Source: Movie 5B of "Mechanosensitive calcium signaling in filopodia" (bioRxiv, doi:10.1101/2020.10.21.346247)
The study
The authors use optical tweezers to pull on single filopodia (thin, actin-rich membrane projections) of cultured human cells, and follow calcium with a fluorescent sensor.

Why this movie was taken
It is a slow-motion excerpt of a longer recording (Movie 5A, about 10 min) of one HEK-293 cell lacking the channel Piezo 1. The cell expresses mApple-myosin X, which induces filopodia, and the calcium sensor GCaMP6f. A concanavalin A-coated bead held in the optical trap was used to pull the tip of one filopodium, by moving the microscope stage. This file shows a single panel, labelled "Calcium": GCaMP6f in green, brighter when calcium rises. The bead and myosin X are not displayed, and no label marks which filopodium is pulled. Recorded at 2 frames per second; the printed clock runs from 454.5 to 494.0 s. It is not stated when pulling began on this clock, or whether the trap is on throughout the excerpt. No scale bar.

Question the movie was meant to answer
Does calcium change in the filopodia or elsewhere in the cell during this period, and if so where and when?

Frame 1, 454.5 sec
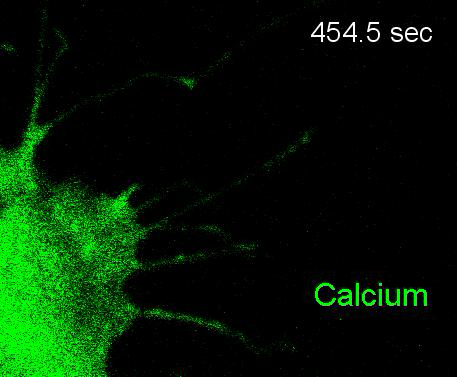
This HEK-293 cell carries filopodia, thin membrane tubes around bundled actin that myosin X helps to build and whose tips it occupies. Resting cells hold cytosolic calcium near 100 nM, more than 10,000-fold below the medium, so even a brief channel opening can raise it sharply in so narrow a tube. The ion can then spread into the cell body, where pumps and buffers limit it and ER stores can amplify it. Pulling a filopodium loads its membrane and its actin core. With Piezo 1 absent, the experiment asks whether force can still raise calcium through another route. One candidate is the L-type channel, which admits calcium at the tips of myosin X filopodia in cancer cells (PMC5146291).

At present the cell looks near baseline, though one frame cannot prove it. GCaMP6f is brightest in the thick cell body, weaker in the thin peripheral cytoplasm and faint in most filopodia, a gradient that cell thickness and sensor amount alone could produce. The brighter base of one short protrusion and the swelling along the longest process may simply hold more cytoplasm. In the longer recording of this cell the bead sits at the tip of the long, straight filopodium, which is therefore the pulled one. It had already flickered repeatedly from about 120 s on that clock. The bead has hardly moved since about 304 s, so the load may be steady now, but the trap's state is not shown. The thick cell body is close to the display's ceiling, which would compress a further rise.

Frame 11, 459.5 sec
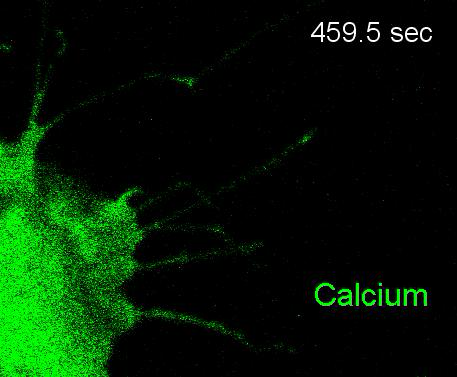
Calcium stays near its starting level in most filopodia and the thin peripheral cytoplasm over these five seconds, with no rise that builds or travels along a shaft. GCaMP6f reports a calcium rise within a fraction of a second, so a sustained influx into a filopodium should have shown by now. The exception is the tip of the long, straight filopodium, the one holding the bead. From about 458 s it is roughly a third brighter than at the start, for longer than flicker would last, while the rest of the shaft gains little. A small local leak of calcium or a slight tilt of the tip into focus would both explain it.

The cell edge is still mobile. The short protrusion gradually bends into a hook, probably through actin remodelling or passive swaying, and its brighter base persists, which favours a thicker pocket of cytoplasm over a brief calcium event. Patches in the peripheral cytoplasm shift shape without a general brightening, as small changes in thickness would produce. If force is acting on the filopodium now, it has not yet evoked a clear response; the thick cell body, near the display's ceiling, shows no change either.

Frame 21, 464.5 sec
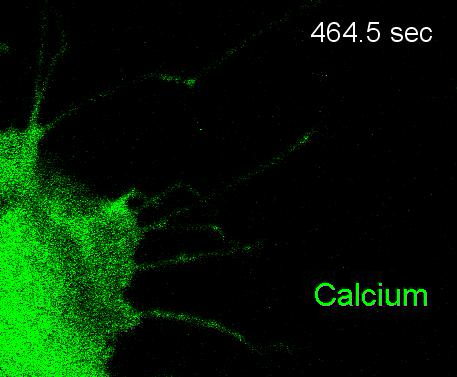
Calcium very probably rises briefly in the pulled filopodium. At 461.5 s the long, straight filopodium brightens along its whole length within one frame, and at 462.0 s it peaks at two to four times its earlier level, brightest at the tip. Its neighbours do not brighten with it, which argues against a change in illumination or overall focus, though this shaft alone swinging into the focal plane remains possible.

If this is calcium, channels in the filopodial membrane probably opened for about a second, and pumps, buffers and dilution into the cell body then cleared the ion. The recovery has an order: the inner third is back to its earlier level by 462.5 s and the middle by 463.0 s, while the tip stays somewhat raised until about 464 s. A base that drains into the large cell body should empty first in this way. The peripheral cytoplasm shows no matching rise, so the signal looks local rather than fed by a cell-wide store release. Whether it began at the tip or along the shaft cannot be resolved at two frames per second. Because the cell lacks Piezo 1, another channel would be needed. The signal arises in the filopodium that holds the bead, but a link to force is unproven.

By 464.5 s the whole shaft is close to its starting level again.

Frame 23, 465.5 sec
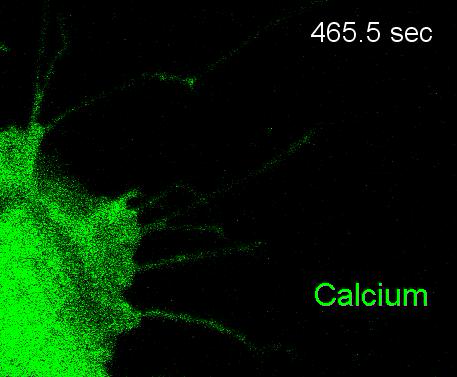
The long, straight filopodium returns to its resting calcium level, with no second transient in this second. Its tip grows slightly dimmer and now matches or falls just below its level at the start, as expected if the last excess calcium from the transient near 462 s is pumped out or diluted, although a small tilt out of focus would look the same. The middle of its shaft is as faint as it was before the transient.

The thin peripheral cytoplasm becomes roughly 10–15% brighter and more even by 465.5 s. The brightening is not confined to the region behind the short hooked protrusion: it appears over most of the visible cell body at 465.0 s, including the thick part, while the filopodia do not brighten consistently with it. So broad and small a step is better explained by a slight thickening or refocusing of the cell body than by calcium entering at one place. If calcium is starting to rise in the cell body, this region should keep brightening and the filopodia should follow from their bases.

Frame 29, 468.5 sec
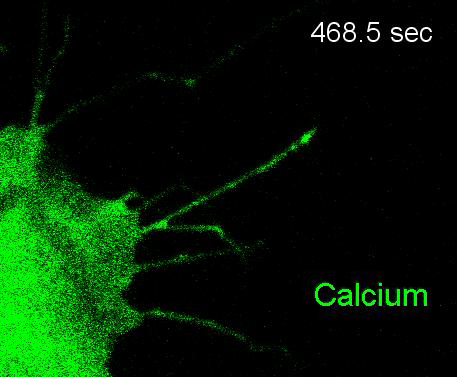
Calcium rises in the long, straight filopodium and this time stays up, probably because channels in its membrane have opened for longer. By 467.0 s the whole shaft has brightened within one frame, and by 467.5 s it reaches a plateau four to eight times its resting signal, brightest at the tip. No part of the shaft clearly leads. The junction near the cell edge lags: it starts to rise at 467.0 s, climbs gradually, then jumps at 468.5 s together with the kinked filopodium that meets the shaft there. This order suggests calcium, free or carried by mobile buffers including GCaMP6f, is spreading inward and entering the branch through the shared base, although separate channel opening at the junction or in the branch is possible.

The other filopodia do not rise and the thin peripheral cytoplasm barely changes, so the faint brightening at 465.5 s was not the start of a cell-body signal. A larger volume and pumps there would dilute and clear what leaks in. Recurrence in the same shaft, now lasting at least 1.5 s, strengthens the calcium reading at 462 s and weakens the focus explanation. The signal therefore does not need Piezo 1. It arises in the filopodium that holds the bead, but its tip does not shift just before the rise, so no visible step in pulling accounts for the timing.

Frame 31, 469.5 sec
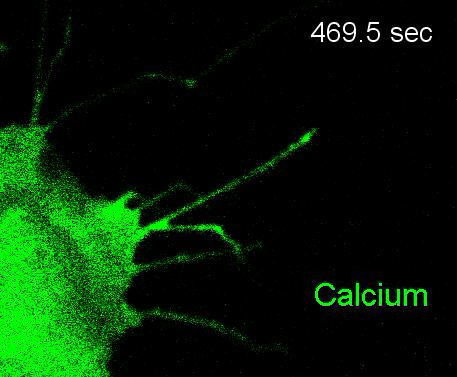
Calcium now rises in the cell body itself, first next to the active filopodium. At 469.0 s the increase is still mostly confined to the junction and the kinked branch. By 469.5 s GCaMP6f brightens in the cytoplasm just behind that base and behind the hooked protrusion, while the cell edge farther along, near the lowest filopodium, barely changes. This gradient places the entry point or trigger near the junction, and the order, shaft before cytoplasm, fits a signal spreading inward. The branch brightens further out along its bend, as if filled from its base.

The shaft holds its plateau while the junction and cytoplasm brighten. So narrow a tube probably cannot supply this much larger volume by diffusion alone, least of all without strengthening itself. More likely the incoming calcium triggers amplification, perhaps ER release through IP3 receptors, or further plasma-membrane channels open near the base. The movie cannot separate these, and a cell-body event that began independently nearby is not excluded.

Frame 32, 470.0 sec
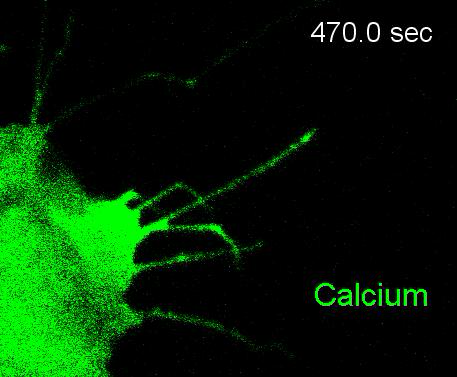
The cell is now amplifying the calcium signal in its peripheral cytoplasm. Within half a second GCaMP6f saturates behind the junction and the hooked protrusion, and the rise extends inward and along the edge to the base of the filopodium just below. Meanwhile the long, straight shaft does not strengthen, and its tip is if anything slightly dimmer, so a surge of influx there is not what feeds this growth. That strengthens the case for a regenerative step, such as calcium-sensitised IP3 receptors releasing ER stores, though channel opening in the local plasma membrane remains possible.

Calcium probably now also runs outward: the thin bent filopodium above the junction and the one below it brighten, having stayed low while only the shaft was active. Both arise from the flooded cytoplasm, so filling from their bases is the simplest explanation. The lowest filopodium and the upper filopodia, rooted beyond the active zone, barely change, so the signal is still regional. Saturation hides its peak.

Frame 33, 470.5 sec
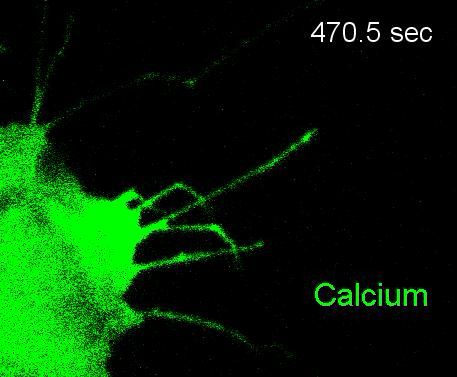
The calcium rise is now spreading through the cell body as a front. In half a second the saturated zone extends inward and along the edge past the base of the filopodium below the junction. Farther out the rise arrives later and smaller. The cytoplasm toward the lowest filopodium brightens, and so does the upper part of the cell, by about a third, from which the upper filopodia arise. Expansion over this distance favours relay, probably ER release sites triggering their neighbours, but the smaller rise at the far edge also fits diffusion from a strong source, and saturation hides the profile near the origin.

The filopodium below the junction brightens along its length to its tip, and the bent one above also strengthens, most clearly near its base. This supports filling from the cell body. The lowest filopodium begins to brighten too, most strongly at its base. The kinked branch hardly changes beside its saturated base. The long, straight shaft gains only near the cell, where calcium could be entering from its root, and shows no new surge farther out. The upper filopodia themselves remain near baseline.

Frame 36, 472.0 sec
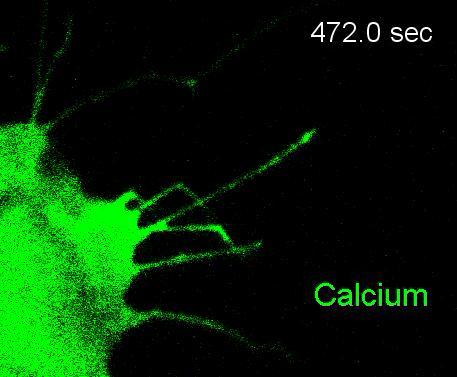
The calcium rise reaches its widest extent at about 471.0 s, and then clearance takes over. At its peak it covers the whole visible cell: the upper part of the cell, far from the junction, is about 40% brighter than before the event, the edge near the lowest filopodium brightens too, and even the thick body, near the display's ceiling, gains a little. The lowest filopodium is about half again as bright as before, and the upper filopodia rise by roughly a third at 471.5 s, as expected if calcium enters them from their newly raised bases. The signal is therefore not confined to one region, although it weakens with distance.

The saturated zone then shrinks over the next second, first along its inner margin and toward the lowest filopodium, so release or influx has probably slowed while ER and plasma-membrane pumps, with dilution, remove the ion. The part still saturated lies behind the hooked protrusion and junction, so the source was probably strongest or longest-lasting there. The bent filopodium and the one below the junction dim along with the cytoplasm at their roots, supporting filling from the base. The long, straight shaft fades along its inner part, where the cell body had probably fed it, but its tip stays bright, perhaps through residual influx. The kinked branch stays high.

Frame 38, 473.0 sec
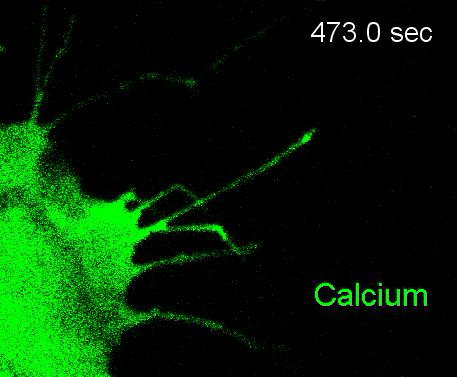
The cytoplasm keeps clearing calcium, while the junction and the two processes it carries stay raised. Behind the junction the saturated zone shrinks steadily toward the hooked protrusion, and the cytoplasm toward the lower filopodia becomes dimmer. The filopodium below the junction loses signal too, most clearly in its outer part, consistent with calcium draining or being pumped out as its root recovers. GCaMP6f releases calcium within a fraction of a second, so the decline over several frames probably tracks mainly pumping, buffering and dilution after release or influx has slowed.

The long, straight shaft behaves differently: its fading has stopped, and by 473.0 s its inner half looks slightly brighter and more continuous, with a bright tip. The kinked branch also stays bright around its bend as its outer end shifts. Falling cytoplasmic calcium would not refill them, so local influx probably continues or has resumed there, although the shaft's gain is small and better focus could explain it.

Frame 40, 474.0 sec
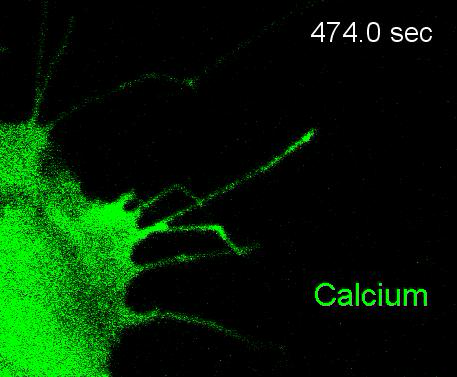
The cell keeps returning its peripheral cytoplasm toward rest, while calcium in the long, straight filopodium stays on the plateau it has held since 467.5 s. Behind the junction, the saturated zone contracts to a small patch beside the hooked protrusion, and the cytoplasm around it dims, as expected if pumps now outpace release and influx. The bent filopodium weakens near its root too, again following the cytoplasm that filled it.

The long shaft does not follow the cell body down. By 474.0 s its outer third is slightly brighter, by about a fifth, while the tip hardly changes and the inner half is thinner and dimmer. So small a shift could be flicker or focus, but a raised outer shaft beside a recovering cell body still needs its own supply, most likely channels that remain open toward the tip. The inner-half gain noted at 473.0 s did not last and was probably flicker or focus. The kinked branch stays bright around and beyond its bend, so it may have its own influx, but its outer segment is moving. The junction also stays bright and partly saturated, perhaps in part because it is thicker.

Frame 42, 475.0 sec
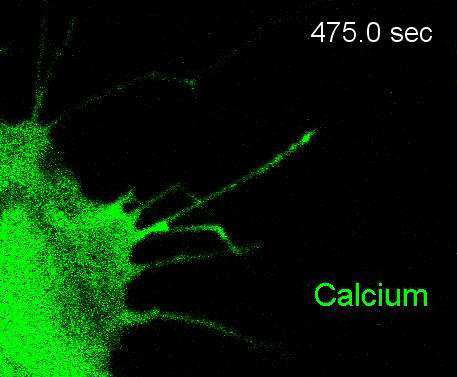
The cell body has almost finished clearing its calcium rise, while the long, straight filopodium, its junction and the kinked branch stay raised. Behind the junction, GCaMP6f dims over both half-second steps until only a small bright spot remains at the root of the hooked protrusion, which was already brighter at the start. The bent filopodium and the one below the junction fade too, as expected if they no longer receive calcium from their roots.

The long shaft keeps its bright tip, while the slight gain in its outer third at 474.0 s is already fading by 475.0 s. The middle and inner parts change no more than flicker. The shaft is thus holding a plateau, with entry and extrusion roughly balanced, and not starting a new transient. The junction stays bright beside dimming cytoplasm. Its thickness alone is not enough, since it had brightened only from 467 to 469 s; supply from the shaft or local entry probably sustains it. The kinked branch declines slowly. The cytoplasm shows no second amplification yet.

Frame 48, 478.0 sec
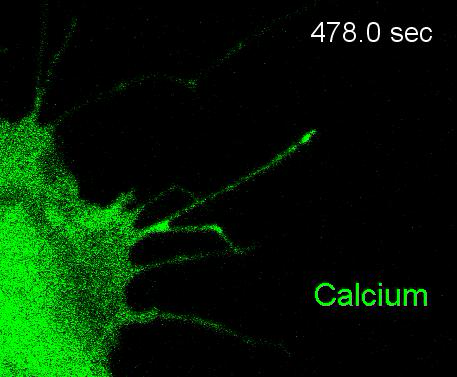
The cell body finishes most of its recovery without a second amplification, and the active junction and branch decline unevenly. At 475.5 s they have weakened, but by 476.5–477.0 s the junction, its link to the cell edge and the inner part of the kinked branch brighten briefly again, and the cytoplasm at the root of the hooked protrusion stops dimming for the same second or so. All then fall together by 478.0 s. A small pulse of entry at the junction, leaking into the nearby cytoplasm, would explain this pairing. The outer segment of the branch fades throughout.

The long shaft shows no matching pulse. It thins and dims slightly toward its base, while the tip stays bright. A narrow tube has much membrane for its volume, so extrusion pumps should empty it quickly; a lasting bright tip therefore suggests some influx continues there, although a wider tip holding more sensor would also look bright. The pulse is too small or too brief to recruit the cell body, or release channels may still be refractory or local stores partly depleted; the movie cannot tell which.

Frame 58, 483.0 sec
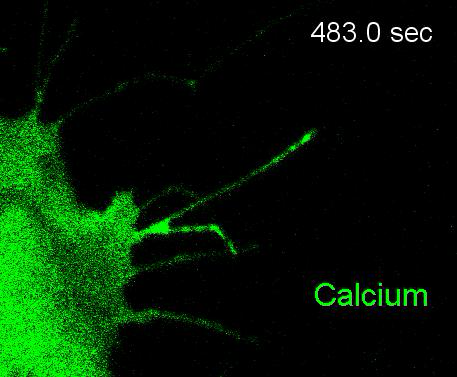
Calcium pulses at the junction and in the kinked branch, and each pulse reaches the nearby cytoplasm. After dimming to 479.0 s, the junction, its link to the cell edge and the branch brighten to about 480.0 s, fall back by 481.0 s, then rise further from 482.0 s, so that by 483.0 s the branch is brighter to its end. The cytoplasm at the junction's root rises and falls with them. The long shaft does not: it stays thin and fairly dim behind its bright tip, and gains only slightly in its outer third at the end. A junction that pulses while the shaft holds steady suggests influx at the junction or branch itself, though supply from the shaft is not excluded. Pulses about three seconds apart could reflect channels that close as calcium builds up and reopen as it clears.

The cell edge also remodels. By about 481 s the gap under the hooked protrusion closes and it becomes a blunt lobe, probably through actin assembly, while the edge beside it withdraws and deepens the notch. The lobe and adjoining cytoplasm are brightest at 483.0 s. Greater thickness could contribute, but rising and falling with the junction favours calcium. Neighbouring filopodia do not brighten clearly, so any spread is still local.

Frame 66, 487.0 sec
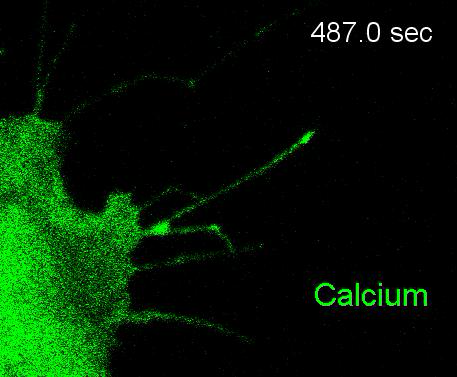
Calcium makes a second, much weaker rise in the cell body, which fails to amplify and is cleared. GCaMP6f brightens modestly in the blunt lobe and the cytoplasm at the root of the junction, strongest around 485.0–485.5 s, then falls by 487.0 s. The lobe stays broad while it dims, so calcium explains the rise better than the thickness raised at 483 s. Nothing spreads as a front, and the neighbouring filopodia stay low, so this looks like local leakage from the junction or a small release that never recruited more sites. Stores or release channels may not have recovered from the burst at about 470 s, or the trigger was smaller.

The decline then reaches the processes: by 487.0 s the junction shrinks and its link to the cell edge thins, while the branch fades, most in its outer segment. The long shaft is dim near its base, yet its tip remains bright. Cytoplasm and junction recover almost together, as expected if supply through the junction had been sustaining the cell-body rise.

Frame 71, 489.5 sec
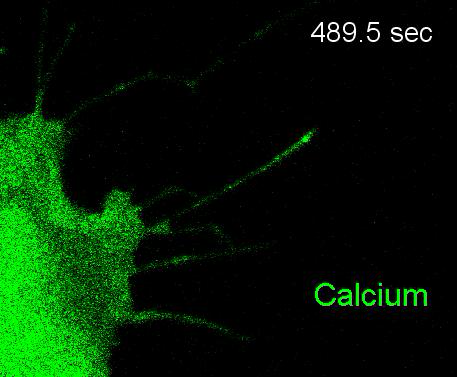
Calcium influx at the junction and kinked branch has probably shut off, and both structures empty quickly. The junction loses most of its GCaMP6f signal between 487.0 and 488.0 s, the branch fades along its whole length with it, and both then stay low. That drop approaches the sensor's own off-rate, so calcium may have fallen even faster. Since this small compartment can clear within about a second, its brightness since 468.5 s must have needed continued or repeated supply. The junction's triangular outline persists but is now dim, so thickness, considered at 474 s, contributed little to its brightness.

The long shaft's inner part also dims, while its tip stays bright, though some 15–20% lower, and its outer half remains visible. This favours a separate, weak influx near the tip, with calcium extruded before much reaches the base, although extra sensor at the tip could contribute. The adjoining cytoplasm reaches its lowest level by 488.5 s. Over the next second nearly all of the visible cell body brightens by roughly 10%, far from the junction as well as near it, while the junction and its branch stay dark. A small change in cell thickness or focus explains that better than calcium from the junction.

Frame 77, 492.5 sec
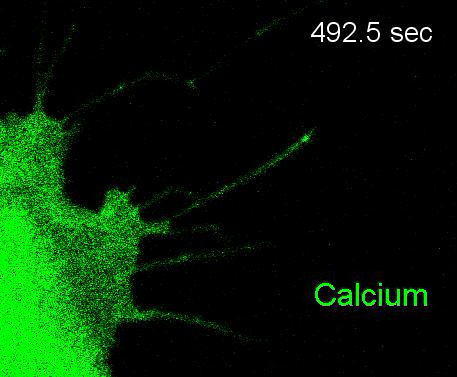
The cell body brightens slowly and broadly, without a front or an obvious point of origin. Since 488.5 s GCaMP6f has risen by roughly 15–30% in both the thick body and the peripheral cytoplasm, while the neighbouring filopodia change little. A regional calcium burst like the one at 470 s would have filled those filopodia from their roots. Spreading or thickening of the cell, or a focus shift, is therefore the likelier cause, and the cell edge is indeed advancing past where it stood at 489 s, although a mild cell-wide calcium rise is not excluded. The link between junction and cell edge fills steadily over the same seconds while the kinked branch stays faint, so it may be gaining cytoplasm from the advancing edge, or admitting a little calcium.

The long filopodium keeps its bright tip, which by 492.5 s is somewhat smaller and about a fifth dimmer, while its middle and inner shaft become more continuous. Calcium from the tip may be spreading inward, but one frame cannot separate that from a focus shift. Meanwhile the spike at the corner of the blunt lobe, faint at 488 s, becomes distinct by 492 s, probably through actin assembly.

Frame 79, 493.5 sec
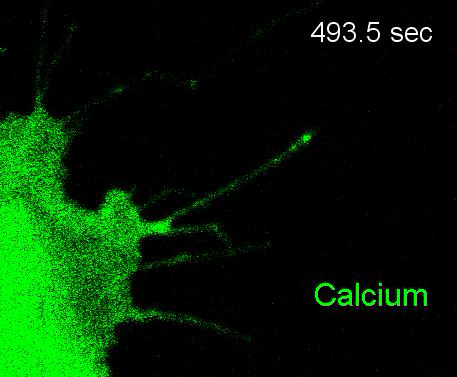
Calcium rises again at the junction, probably because channels there reopen about five seconds after its last supply shut off. The junction nearly doubles at 493.0 s and approaches saturation in places by 493.5 s, about 2.8 times its level at 492.5 s, and the kinked branch regains signal past its bend. This jump and the branch's response separate it from the slow filling of the link seen since 489 s, in which the branch took no part.

The long shaft gains signal at both ends, with a larger, brighter tip and a stronger link to the junction, while its middle changes little. A wave travelling in from the tip is therefore not evident, and two entry sites active almost together fit better, although a fast signal could pass between frames. The blunt lobe and the cytoplasm at the junction's root brighten by 10–15%, but so does cytoplasm farther along the edge, so this may continue the broad brightening of the cell body rather than leakage from the junction. Neighbouring filopodia stay low and no front forms. The influx sites thus recover repeatedly without Piezo 1; whether force reopens them remains unknown.

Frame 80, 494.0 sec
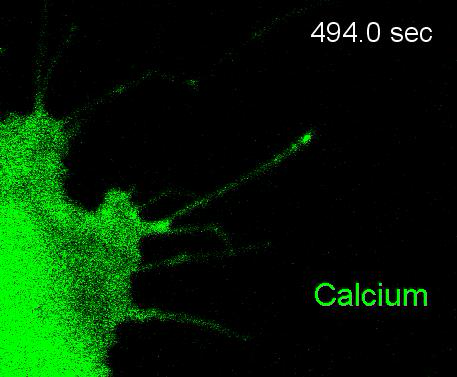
The new calcium entry at the junction has not grown over this last half second. GCaMP6f there and in its link to the cell edge falls by about a tenth to a fifth, and the kinked branch weakens too, so influx has probably slowed enough for extrusion and dilution to match or exceed it, although one frame step cannot show a lasting decline. The long filopodium keeps its bright tip, consistent with continued entry near it.

The blunt lobe and the cytoplasm at the junction's root change little, and neighbouring filopodia stay low. At 470 s amplification in the cell body followed the shaft's rise by about three seconds, so the excerpt ends too early to tell whether this event will recruit the cell body.

Across the excerpt, calcium rises repeatedly in the filopodium that holds the bead and at its junction, and only once spreads strongly through the cell body. Piezo 1 is not required. The filopodium's tip shifts too little to mark a fresh pull, and the trap's state is not shown, so force remains a plausible but untested trigger.

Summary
Calcium in a filopodium depends on entry through its membrane, extrusion by pumps and exchange with the cell body through its base. In this Piezo 1-lacking HEK-293 cell, the filopodia start near baseline (454.5 s). The long, straight filopodium, which holds the bead in the longer recording, probably flickers at 461.5–462.5 s. From 467.0 s its whole shaft rises to a plateau, brightest at the tip. The junction at its base and the kinked branch follow by 468.5 s, and the adjoining peripheral cytoplasm by 469.5 s. There the rise grows without any strengthening of the shaft, so local amplification is likely, perhaps by ER release. By 471.0 s it has reached the whole visible cell, weaker with distance, and the neighbouring filopodia fill, probably from their bases. The cytoplasm has mostly cleared by about 478 s.

The shaft stays raised, declining slowly, with its tip bright to the end. The junction and branch pulse on their own: weakly at 476.5 and 480 s, then from 482 to 486 s with a modest cytoplasmic response. They empty by 488 s and the junction rises again at 493–493.5 s. From 489 s the whole cell body also brightens slowly while the neighbouring filopodia change little, probably through thickness or focus. Meanwhile the hooked protrusion becomes a lobe.

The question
Calcium does change, and the movie answers where and when clearly for the main event. The pulled filopodium rises at 467.0 s, the junction and branch by 468.5 s, and the cytoplasm at 469.0–469.5 s, peaking in extent near 471 s; the frames at 454.5, 469.5 and 471.0 s show the contrast. Later pulses are mainly in the junction and branch (476.5, 480, 482–486 and 493 s). The 462 s flicker is less certain, and display saturation compresses changes in the thick cell body and hides peak amplitudes.

The cause is unanswered. Piezo 1 is not required, and the active filopodium is the one holding the bead. But the bead hardly moves during this period, so no fresh pull sets the timing, and in a companion movie a filopodium without a bead also lights up, so some signals are spontaneous. The source is not identified here; in companion movies a stretched shaft rises after thapsigargin, which empties ER stores, but not in calcium-free medium with EGTA, which favours entry through the plasma membrane for the shaft signal.

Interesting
First, the junction may be a calcium entry site in its own right. It pulses at 476.5, 480 and 482–486 s while the shaft holds steady, and empties within about a second at 487–488 s. Confidence is moderate. Faster imaging with a calcium-insensitive volume marker, plus local calcium chelation, could test this.

Second, the cell body may amplify only above a threshold, or become refractory: the first rise spreads from 470 s through the visible cell, but later ones do not. Confidence is moderate that the response differs, low about why. Blocking IP3 receptors or emptying ER stores should abolish the spread but spare filopodial rises if ER release drives it; repeating equal stimuli at varied intervals would separate threshold from recovery.

Third, the hooked protrusion becomes a lobe about ten seconds after the burst at its root and later extends a spike, while the edge beside it withdraws. Calcium might promote local actin assembly, but this edge was already mobile, so confidence is low. Imaging actin and calcium together, with calcium buffered or uncaged locally, could test it.

